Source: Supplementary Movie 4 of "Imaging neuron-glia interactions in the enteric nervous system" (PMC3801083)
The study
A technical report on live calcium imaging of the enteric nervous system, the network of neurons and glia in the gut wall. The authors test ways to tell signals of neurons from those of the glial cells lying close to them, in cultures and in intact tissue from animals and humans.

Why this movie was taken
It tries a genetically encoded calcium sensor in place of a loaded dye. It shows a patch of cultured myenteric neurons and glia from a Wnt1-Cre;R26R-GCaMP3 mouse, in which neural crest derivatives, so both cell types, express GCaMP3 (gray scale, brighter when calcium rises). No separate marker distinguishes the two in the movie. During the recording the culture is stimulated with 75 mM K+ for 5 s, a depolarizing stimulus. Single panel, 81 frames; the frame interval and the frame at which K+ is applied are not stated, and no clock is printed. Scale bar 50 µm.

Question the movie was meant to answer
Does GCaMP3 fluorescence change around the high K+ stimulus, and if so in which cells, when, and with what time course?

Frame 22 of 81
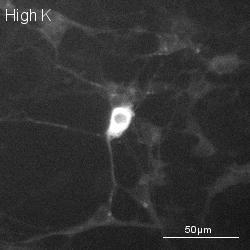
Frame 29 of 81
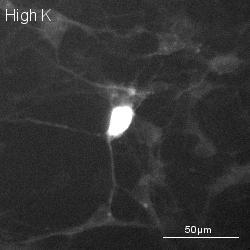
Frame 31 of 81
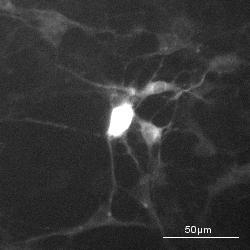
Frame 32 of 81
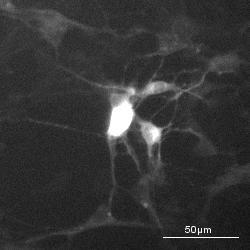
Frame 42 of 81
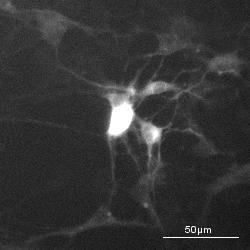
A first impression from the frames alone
Delayed recruitment of neighbours about 7 to 10 frames after the neuron, nearer cells before farther ones. Seen: the neuron and thin fibres rise at frame 22. A strip and bright spot beside the touching cell rise at 29, the slender soma at 30, the angular soma at 31 and the touching cell at about 32. The farther cell rises later and weakly. Known: enteric glia can raise calcium in response to neuronal ATP. Inference: transmitter from the neuron or axons triggers the neighbours, possibly with relay between glia. The long gap between a near-instant neuronal rise and a tight cluster of neighbour onsets suggests a threshold process rather than simple diffusion from a source already active at frame 22. This is one event with no cell marker.

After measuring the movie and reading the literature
Gut glia light up seconds after a neuron
In one recording, four neighbours of a stimulated cultured gut neuron (called glia by the authors) lit up about 3.5 to 6 seconds after it; the paper already plots this delay, and the order does not simply run from nearest to farthest.

The tests that would settle cause, blocking release or purinergic receptors and staining these same cells, cannot be made from this recording. What can be seen is one event in one dish. A bright neuron and its fibres respond at once to high potassium, and 4 of 4 named neighbours respond seconds later. The neuron jumps at frame 22; the neighbours follow from frame 29 onward. The paper's time axis implies two frames per second, so the lag is about 3.5 to 6 seconds. The late rises far exceed noise, drift is at most 0.3 pixel, and 6 of 6 bystander somata show no second rise.

The claim that nearer cells respond first fails. The slender cell, 34 µm from the neuron centre, precedes the angular cell at 22 µm, which precedes the touching cell at about 15 µm; only the faint cell at 78 µm fits. Five of the six silent bystanders also lie nearer the neuron's edge than that far responder, and four overlap early-active fibres. The rise begins at one corner beside the neuron and spreads contiguously. Onset follows distance from that corner (rho about 0.6) better than distance from the neuron (0.38).

That pattern suits a relay between glia, but does not prove it. Path length along the cells predicts timing no better than straight-line distance, the best scanned origin is not the first-lit strip, and silent bystanders may simply be insensitive. A moving transmitter front remains possible. Some late regions also step slightly at frame 22, probably from overlying fibres or scatter. The rise starts while the High K label is on, but within about a second of its end, so a washout effect is unlikely rather than excluded.

Neuron-to-glia signalling is still the best account of the delay. The late somata show almost no direct step, and the paper says a glial cell line does not respond to high potassium. Movie 1 also has late somata, with longer lags; Movie 2 gave no separable second phase.

The central finding is the paper's own. Figure 5F-H shows this recording, plots the neuron and the same four cells, and calls the delay neuron-to-glia communication. Figures 3, 4 and 6 give related delayed glial responses. The nearest outside paper opened, on intact colon, describes glia following neurons and spreading patchily, with true propagation left open. Only the within-event map is left as new, and it rests on one event.

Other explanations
1) Each glial cell responds independently to diffusing transmitter, with different sensitivity: about 30%. For: common long gap, and straight-line distance predicts as well as path distance. Against: contiguous sweep; far cell starts at its rim. Silent nearer bystanders need only be insensitive or not glia, so they do not exclude it.
2) Late cells are neurons or respond directly to K+: about 5%. Against: almost no step at 22; the paper states a glial cell line did not respond to high K+. No marker here.
3) Response to ending K+ flow (solution or mechanical switch): about 10%. For: onset is within about 1 s of label end. Against: strip and spot rise at 29 and slender soma at 30, while the label stays on through 30; 6 of 6 bystanders silent. Not excluded.
4) Scatter from the saturated neuron: under 2% for the main rise; plausible for the small step at 22 in the touching cell.
5) Display rescaling or splice: under 1%; background moves by under 1 grey level.

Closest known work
PMC3801083 (opened): same event and traces; lacks an onset map.
Nearest outside paper, PMC4639702 (opened): GCaMP3 in intact mouse colon; glia follow neurons by 1-3 s and glial activity spreads in a 'stepped' or 'patchy' way; authors leave open whether the glial network truly propagates. Differs in tissue and stimulus.
PMC5403822 (opened in passages): delayed glial responses to neuronal activation in mouse submucosal plexus, inhibited by P2 and P2Y1 antagonists; latency 16-20 s.
PMC12478476 (opened in passages): review; P2Y1/M3 to calcium to ATP release through connexin-43; cites Zhang et al. 2003, 'Intercellular calcium waves in cultured enteric glia from neonatal guinea pig' (title seen, paper not opened).
Gomes et al. 2009: only as cited in PMC3801083.
Left as new: only the within-event map (focal start, contiguous sweep, silent nearer bystanders), from one event.

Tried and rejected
Distance from neuron edge or early-active fibres as ordering variable: weak (rho 0.38, 0.37). Path distance did not beat straight-line distance, so contact relay is not separated from extracellular spread. Assigning the first strip and spot to the slender cell by its persistent signal failed (remaining 0.22 and 0.04 against 0.72), so which cell ignites first is unresolved. Onset order at an 80% threshold moved strip and spot later, though soma order held. Speed fits for slender and angular cells (R2 0.46-0.47) are not relied on. A second phase in Movie 2 was sought and not found.

